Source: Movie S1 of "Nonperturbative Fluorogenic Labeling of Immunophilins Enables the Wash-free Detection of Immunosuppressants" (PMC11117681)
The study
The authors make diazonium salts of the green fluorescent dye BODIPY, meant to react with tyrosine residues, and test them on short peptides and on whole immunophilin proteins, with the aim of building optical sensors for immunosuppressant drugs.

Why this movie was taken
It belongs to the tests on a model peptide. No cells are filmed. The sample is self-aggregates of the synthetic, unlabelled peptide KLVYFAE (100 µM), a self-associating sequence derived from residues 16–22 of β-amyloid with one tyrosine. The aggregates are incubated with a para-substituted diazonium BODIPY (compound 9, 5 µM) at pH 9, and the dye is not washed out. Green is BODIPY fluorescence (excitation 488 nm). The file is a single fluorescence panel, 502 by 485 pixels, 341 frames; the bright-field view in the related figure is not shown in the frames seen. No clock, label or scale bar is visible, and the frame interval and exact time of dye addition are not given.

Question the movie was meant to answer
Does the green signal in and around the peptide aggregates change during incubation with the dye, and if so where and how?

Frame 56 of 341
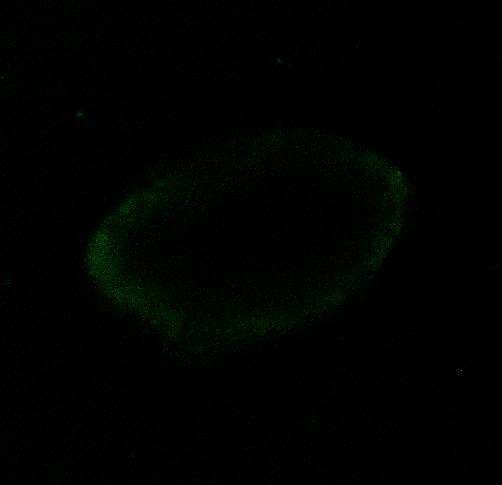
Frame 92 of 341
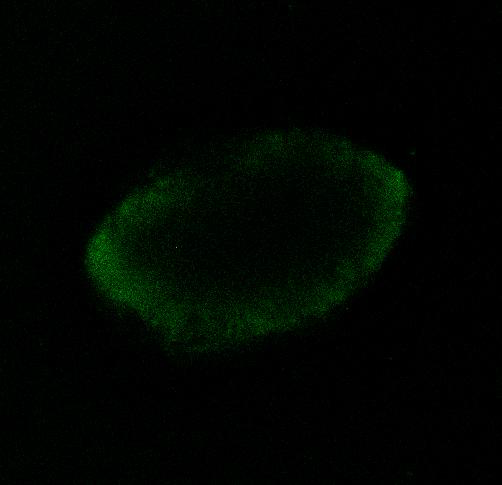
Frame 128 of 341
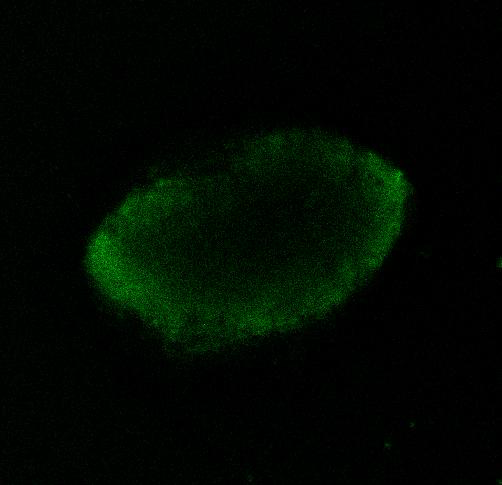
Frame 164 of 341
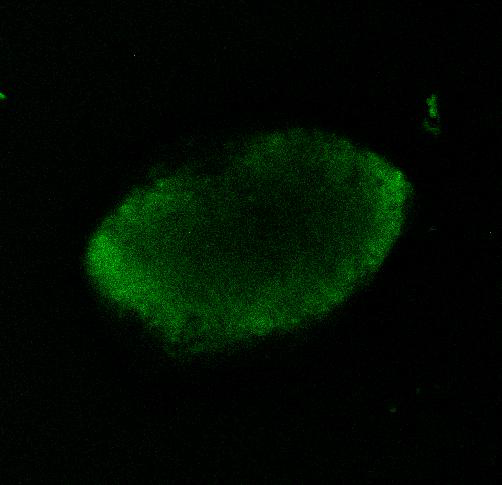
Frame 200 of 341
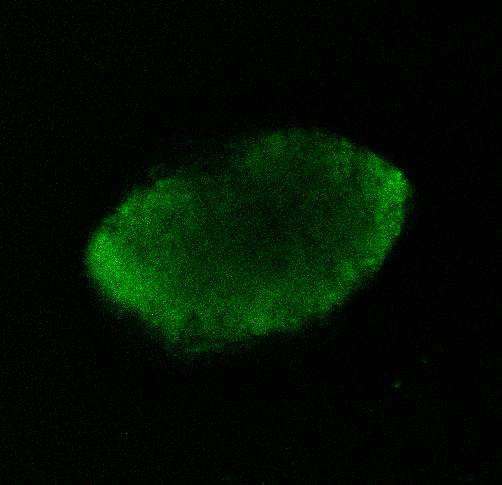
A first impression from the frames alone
BODIPY signal fills the aggregate from the surface inward as a soft gradient, and the gain moves from rim to core. Seen: a weak rim around a nearly dark core at frame 56, a smooth inward gradient by 128, and an interior still filling at 341 inside an unchanged outline. The earlier notes record the rim's gain falling while the core's rises, with the core going from about half to about three-quarters of shell brightness between frames 200 and 341. Established: fast irreversible capture at limited sites tends to give a saturated shell behind a sharp front. Inference: dye percolates through a permeable peptide body with slow coupling or reversible binding, so the interior can be reached by a small hydrophobic diazonium dye. The movie alone cannot separate this from slow brightening of dye already inside.

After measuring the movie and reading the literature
Dye soaks into a peptide clump from outside
In one filmed peptide clump, a green dye lights up the edge first and then the middle over about ten minutes, as expected when a small molecule soaks into a permeable solid.

The deciding tests for the cause cannot be run: there is one movie, one aggregate and one optical plane, without a size series, washout or tyrosine-free peptide. What follows holds for this aggregate only.

The observation is real. At frame 56 the rim averages 13 grey levels and the core 0.7; at 341 they are 112 and 80. Core over rim climbs from 0.06 to 0.26 (frame 128), 0.47 (200) and 0.75 (341). The rim gains faster early and the core faster late in 8 of 8 angular sectors, and signal arrives outside, middle, core in 8 of 8. Drift is about a pixel and saturation negligible; a black-level clip hides the faintest early signal.

Several measurements limit the picture. A deeper band overtakes a shallow one over the whole aggregate but in only 4 of 8 sectors, and in 2 of 8 the core ends brighter than its local outer band. Mid-movie, bands deeper than 24 px gain at similar rates. Arrival follows depth (R2 0.87) better than depth squared (0.78), which is not the simplest diffusion signature. An early hope that loose fragments keep pace with the rim did not survive counting: the median of 73 sightings was about 0.4 of the rim, so I withdraw it as a control.

I infer inward transport of dye through a permeable body, at about 80%. Uniform brightening fits worse than a delayed rim curve, vertical entry alone fits badly, and early rim bleed-through is at most 2%. Entry from above through a body of uneven thickness remains possible.

The first reader's chemical step is not supported. A soft gradient was taken to suggest slow coupling or reversible binding. Irreversible coupling at sites that fill up fits as well as or better than plain diffusion or slow local brightening (rms 3.21, 3.99, 3.87), with more parameters and a single start; irreversible capture at excess sites is worse (5.29). Only an abrupt shell front is rejected.

The source paper already prints this aggregate in Fig. 3c, minute by minute with a scale bar, though its text says only that labelling takes minutes and does not discuss the rim or penetration. Figs S6 and S7 do not address it. The nearest opened study fits dextran entering hydrogels over time (PMC7896003). This is an ordinary, displayed case. Its one caution, that brightness in such aggregates can mix transport with labelling, is an inference still to be tested.

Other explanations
1. Uniform slow brightening of dye already inside, as sole cause: about 4%. Against: rms 8.94 with one scale per pixel versus 2.65 for a delayed, scaled rim curve with two values per pixel; order in 8 of 8 sectors. For: near-equal mid-movie rates; whole-aggregate rank reversal only 4 of 8 by sector. It may contribute. 
2. Out-of-focus rim light in the core: about 3%. Against: core/rim only 0.02 at frame 40 and core gain exceeds rim gain late. 
3. Entry from above and below with a thinner edge filling first, as main cause: about 10%. Uniform vertical entry alone fits badly (rms 11.54, 6 of 6 starts) and adding it to lateral diffusion gives no gain (3.87); but a thickness that varies with depth was not modelled and only one plane was filmed. The bright-field outline in Fig. 3c extends further at lower left than the fluorescent section. 
4. Display curve, bleaching, quenching or light absorption flattening the rim: about 3% as sole cause; may add to rim slowing, and does not explain the ordered arrival. 
5. Sharp saturated shell: rejected. 
6. Reversible versus irreversible binding: cannot be told apart.

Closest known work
Nearest opened: PMC7896003, time-resolved confocal profiles of labelled dextran entering hydrogels, fitted to a diffusion model. Same: fluorescent solute entering a permeable body from its edge, modelled by depth and time. Differs: inert tracer, polymer gel. PMC4415405 (opened): time-lapse confocal of solutes entering bacterial colonies; cells, no reactive dye. PMC10966163 (opened): solute entry into sub-mm spheroids, D about 90-180 um2/s; by Raman, non-reactive solute. PMC9234035 (abstract only): hypericin penetration in glioma spheroids. What is left as new is only the material: a tyrosine-reactive dye in a KLVYFAE aggregate, and Fig. 3c already displays that. Eight limited open-access searches returned no matching time course for amyloid-like aggregates (25 the most direct).

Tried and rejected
Small-fragment control, withdrawn: seven hand-picked fragments had mean brightness 0.5-2.4 times the 8-16 px rim, and I first read this as fragments keeping pace with the rim. An automatic count of 73 sightings gave a median of only 0.37-0.45 of the rim, and brighter than the core in 12 of 12 (frames 31-100), 21 of 30 (101-200), 2 of 17 (201-260) and 0 of 14 (after 260). Sightings can repeat the same fragment, many are out of focus, and the cut-off admits dim ones; the control is inconclusive. Diffusion driven by measured rim pixels: rms 10.3, worse than the separable model (8.94), capture and vertical terms at zero; it ignores density differences, so depth-band models were used instead. Vertical entry alone rejected (11.54). Area at 40% of rim brightness is confounded by the unfilled ring.

